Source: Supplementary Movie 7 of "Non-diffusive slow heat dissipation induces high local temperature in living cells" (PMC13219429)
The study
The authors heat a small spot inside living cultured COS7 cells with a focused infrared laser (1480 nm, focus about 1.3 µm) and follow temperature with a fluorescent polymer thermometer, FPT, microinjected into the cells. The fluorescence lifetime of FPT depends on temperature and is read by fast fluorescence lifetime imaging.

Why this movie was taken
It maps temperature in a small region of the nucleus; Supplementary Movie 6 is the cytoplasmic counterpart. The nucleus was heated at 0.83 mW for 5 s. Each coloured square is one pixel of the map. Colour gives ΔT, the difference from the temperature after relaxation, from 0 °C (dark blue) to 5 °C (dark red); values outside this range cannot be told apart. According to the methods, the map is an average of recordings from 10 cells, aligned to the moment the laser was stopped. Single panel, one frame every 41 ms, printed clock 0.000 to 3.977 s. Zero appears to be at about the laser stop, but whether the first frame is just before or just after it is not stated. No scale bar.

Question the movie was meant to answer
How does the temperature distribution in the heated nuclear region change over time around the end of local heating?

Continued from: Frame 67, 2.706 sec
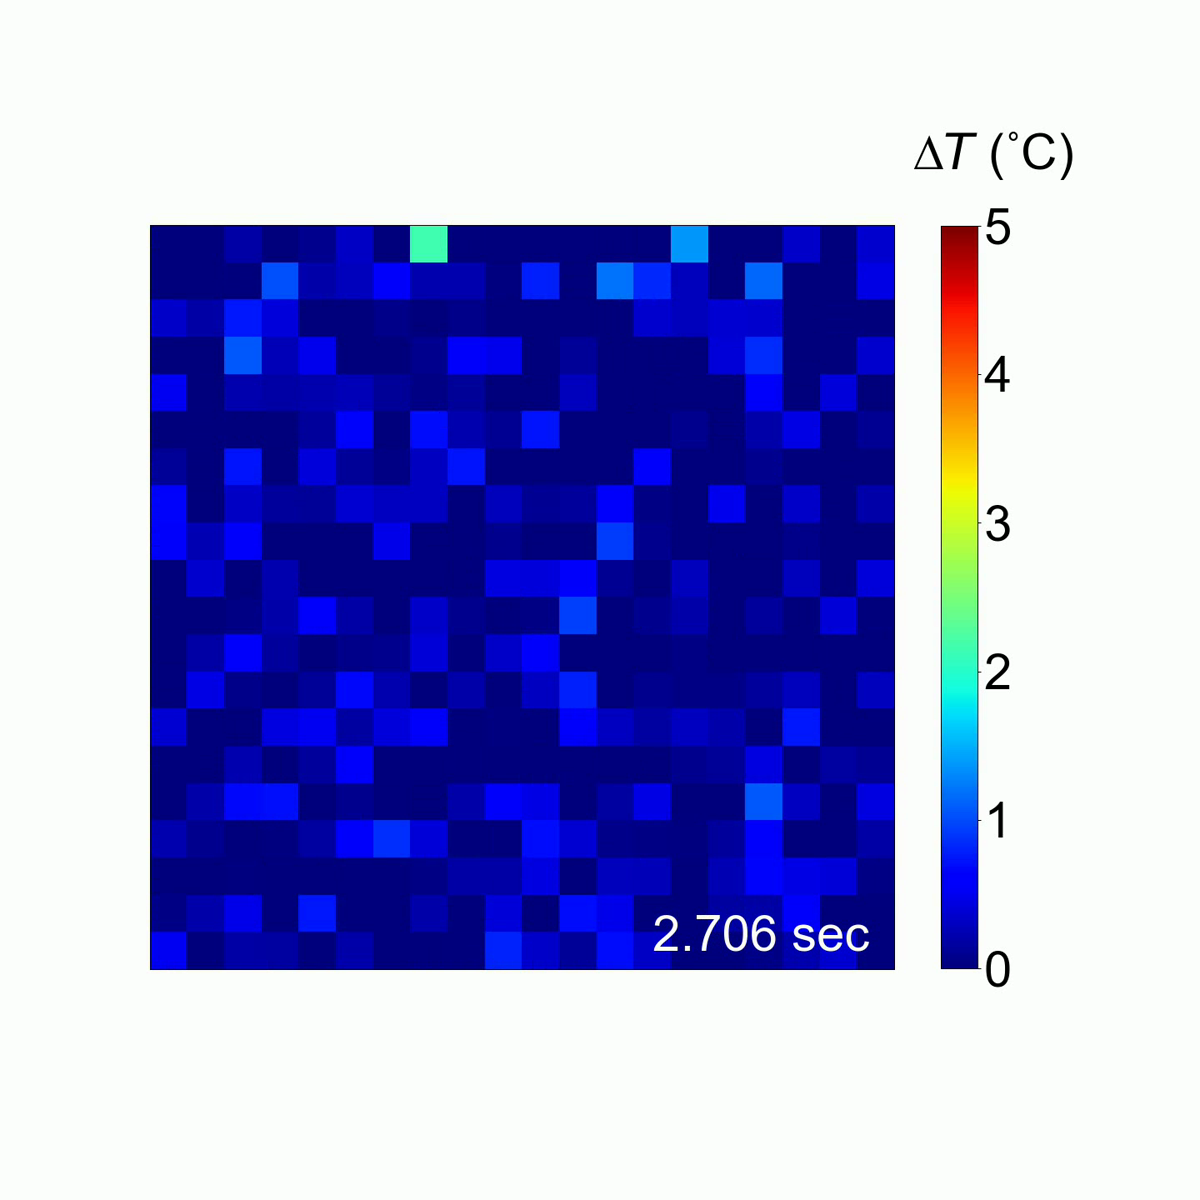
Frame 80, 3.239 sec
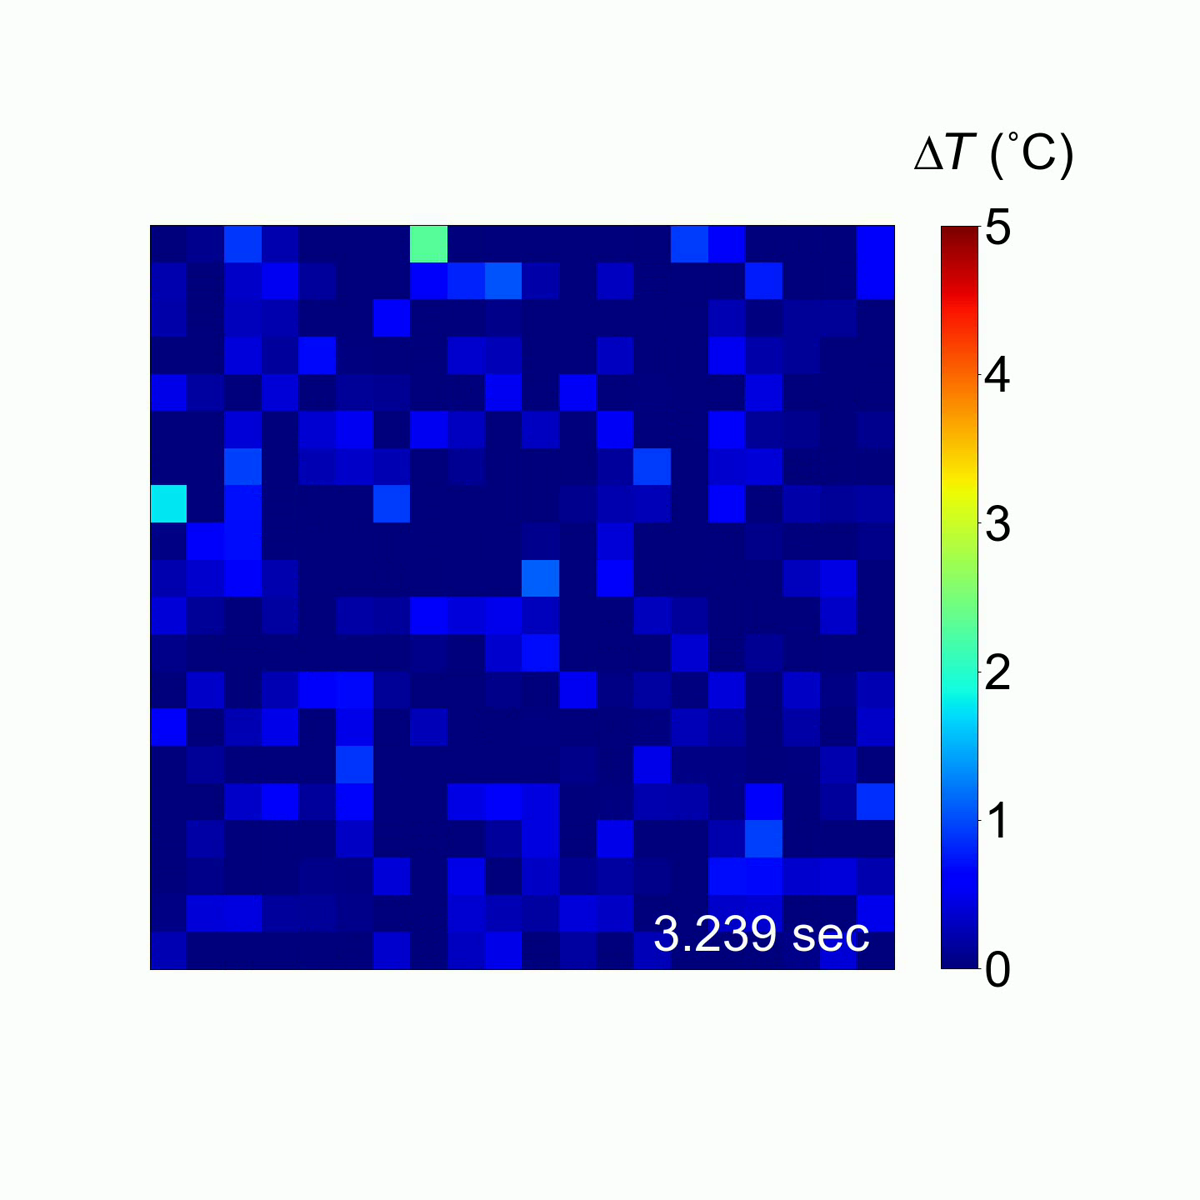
The nucleus stays near its relaxed temperature, with no sustained rewarming over these 0.53 s and only hundredths of a degree of broad cooling. At the focus, loose spots mostly near 0.5–0.9 °C come and go. Two others read about 1.3 °C at 3.034 and 3.075 s, the second low again by 3.157 s, and the first reaches about 1.1 °C once more at 3.239 s while its neighbours stay mostly low. Heat held by nuclear macromolecules should not jump like this, so the changes are most likely lifetime noise.

Roughly half the mapped nucleoplasm sits at or very near zero, as expected if noise is centred on zero and negative values are hidden. This supports full relaxation of the surroundings, unless the reference came from these same seconds. Averaged over the interval, the heated nucleoplasm lies within a few hundredths of a degree of the periphery, so no local excess of 0.1 °C is left.

One peripheral spot rises from about 1 to 1.7 °C by 3.239 s without warming its neighbours, and the high edge spot still fluctuates between about 1.9 and 2.7 °C. Neither behaves like conducted heat.

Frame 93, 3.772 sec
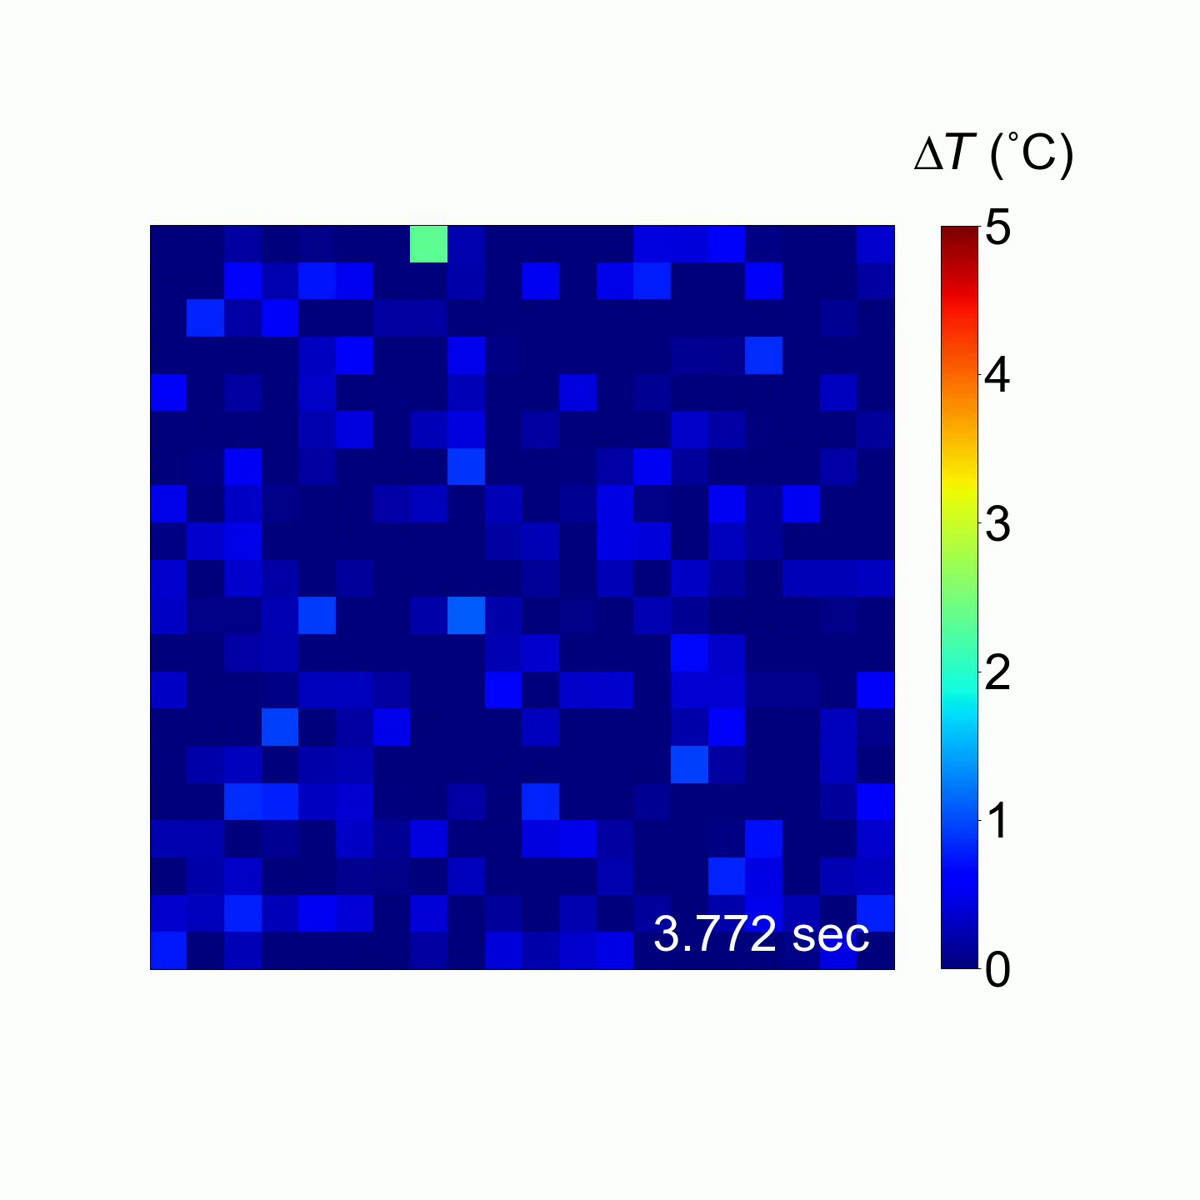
The nucleus remains near its relaxed temperature, with no sustained cooling or rewarming over these 0.53 s. Near the focus, a short row of spots reaches about 1.1 °C at 3.321 s, but little stands out there by 3.526 s. A looser group at about 0.4–0.8 °C appears at 3.690 s, and by 3.772 s it has given way to a single spot near 1.1 °C with low neighbours. Nucleoplasm releasing stored heat, or FPT recovering slowly, should fade steadily in place, so these changes are most likely lifetime noise.

The peripheral spot that had risen to 1.7 °C falls below 1 °C by 3.280 s, supporting my reading of that rise as noise. The high edge spot still fluctuates between about 1.8 and 2.8 °C. Averaged over the interval, the periphery sits at about 0.01 °C. The heated nucleoplasm lies less than 0.1 °C higher, as do several equally sized patches elsewhere, so the slow local relaxation has no resolvable continuation here.

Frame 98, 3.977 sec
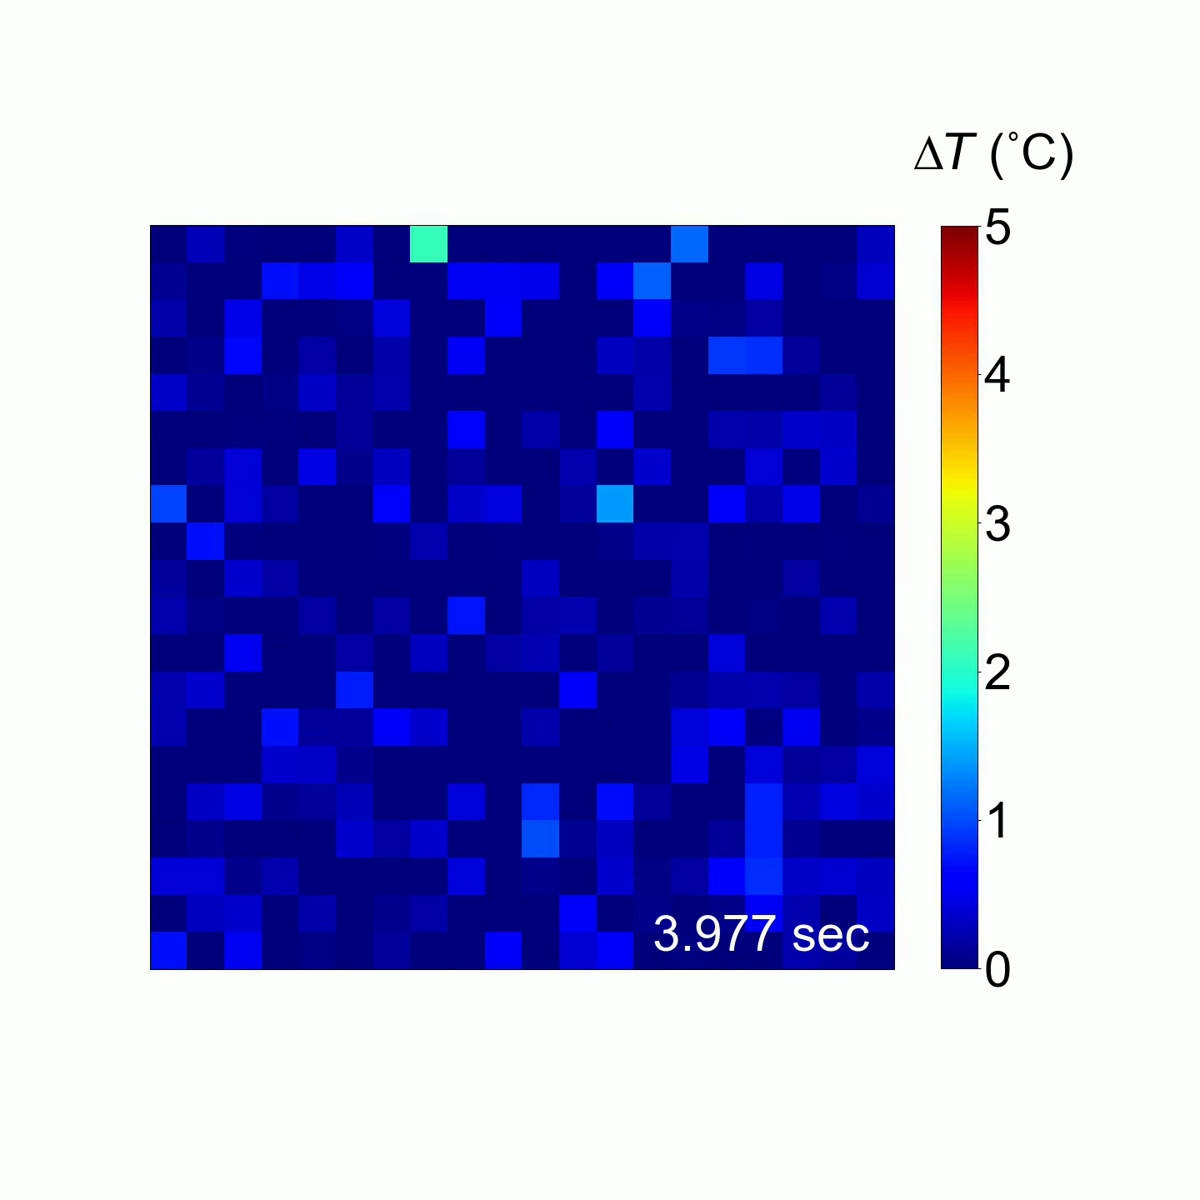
The nucleus ends the recording near its relaxed temperature, with no net cooling or rewarming over these 0.2 s. The lone spot near the focus that read about 1.1 °C falls to roughly 0.6 °C by 3.854–3.895 s, then returns to about 0.7 °C. It stays in place, unlike the flicker I described last time, but its neighbours remain mostly low and its signal does not fade steadily. A small reference error plus lifetime noise therefore explains it better than retained heat. The high edge spot still wanders, between about 1.9 and 2.4 °C.

Overall, the nucleus lost about two thirds of its broad warming by 0.082 s and the rest ever more slowly over 2–3 s. The heated nucleoplasm kept a local excess that faded in place, from about 1.7 °C at 0.041 s to 0.3 °C at 0.533 s and into the noise by about 2 s, far slower than conduction through micrometres of water allows. Slow heat release by the crowded nucleoplasm could explain that, but so could delayed FPT recovery or exchange. Separating them would need a second thermometer with a different readout, or a test of FPT's response time in nucleus-like surroundings.

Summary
The nucleus of COS7 cells is heated where its water absorbs focused infrared light, and it cools when that input ends. FPT reports this through its temperature-dependent lifetime. At 0.000 s, nucleoplasm at the focus is at least 5 °C above its relaxed temperature, and the periphery about 3 °C above. The periphery then drops to 1.6 °C at 0.041 s and 1.0 °C at 0.082 s, and more and more slowly to 0.36 °C at 0.369 s, about 0.1 °C at 1.6 s and near zero after 3 s. The heated nucleoplasm averages 3.3 °C at 0.041 s and 1.9 °C at 0.123 s. Its excess over the periphery fades in place without widening: about 1.7 °C at 0.041 s, 1.1 °C at 0.123 s, 0.5 °C at 0.369 s, 0.25 °C around 0.9 s, and within noise by about 2 s. Conduction in water can explain the broad loss, but should erase a micrometre-scale peak in under a millisecond. Even the up to sixfold lower conductivity calculated for cells (PMC7242542) would not bridge that gap. Gradual heat release by crowded nucleoplasm, or delayed recovery or exchange of FPT, could sustain it.

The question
The movie answers this largely. It shows the heated nuclear region passing from a steep, centred ΔT profile to a flat one, with both the broad warming and the local peak falling fast at first and then slowly. No warm ring moves outward and nothing later rewarms. Single late frames look relaxed, but averages show cooling until about 2–3 s. The true peak is hidden by saturation at 0.000 s, negative values are hidden later, and the exact laser stop is uncertain by about a frame. Without a scale bar, the profile's width cannot be given. The map also cannot show whether the slow local component is retained heat or slow FPT behaviour.

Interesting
1. The local excess in the nucleus outlasts conduction by at least a hundredfold. The pattern is clear, the cause is not. In the cytoplasmic counterpart (Supplementary Movie 6) a local peak also survives, but it is narrower and only about 0.7 °C above the periphery at 0.041 s, so the nucleus may hold more, if heating and alignment were comparable. In the one rhodamine B liposome (Supplementary Movie 1) no local difference is resolved after the laser stops. FPT delay is not excluded: thin brushes of a related polymer respond in about 0.16 ms, but a hydrogel film of it also has a phase lasting seconds (PMC9059119). Varying heating duration and FPT mobility, with a second type of thermometer, would test it.

2. The broad warming has a tail lasting seconds. It follows the curve expected for water cooling after 5 s of point heating, so ordinary conduction is likely. The single cell heated for 5 s in Supplementary Movie 5 supports this: its lifetime keeps rising slowly during heating and falls slowly for about 2 s afterwards. Slow FPT behaviour could add to it; FPT in medium alone would tell.

3. One flank is warmer at 0.000 s, about 4 against 2.5 °C. The cytoplasmic map is warmer on the same side, so a nuclear structure is unlikely; beam shape or scanning is likelier. Rotating the scan would tell.

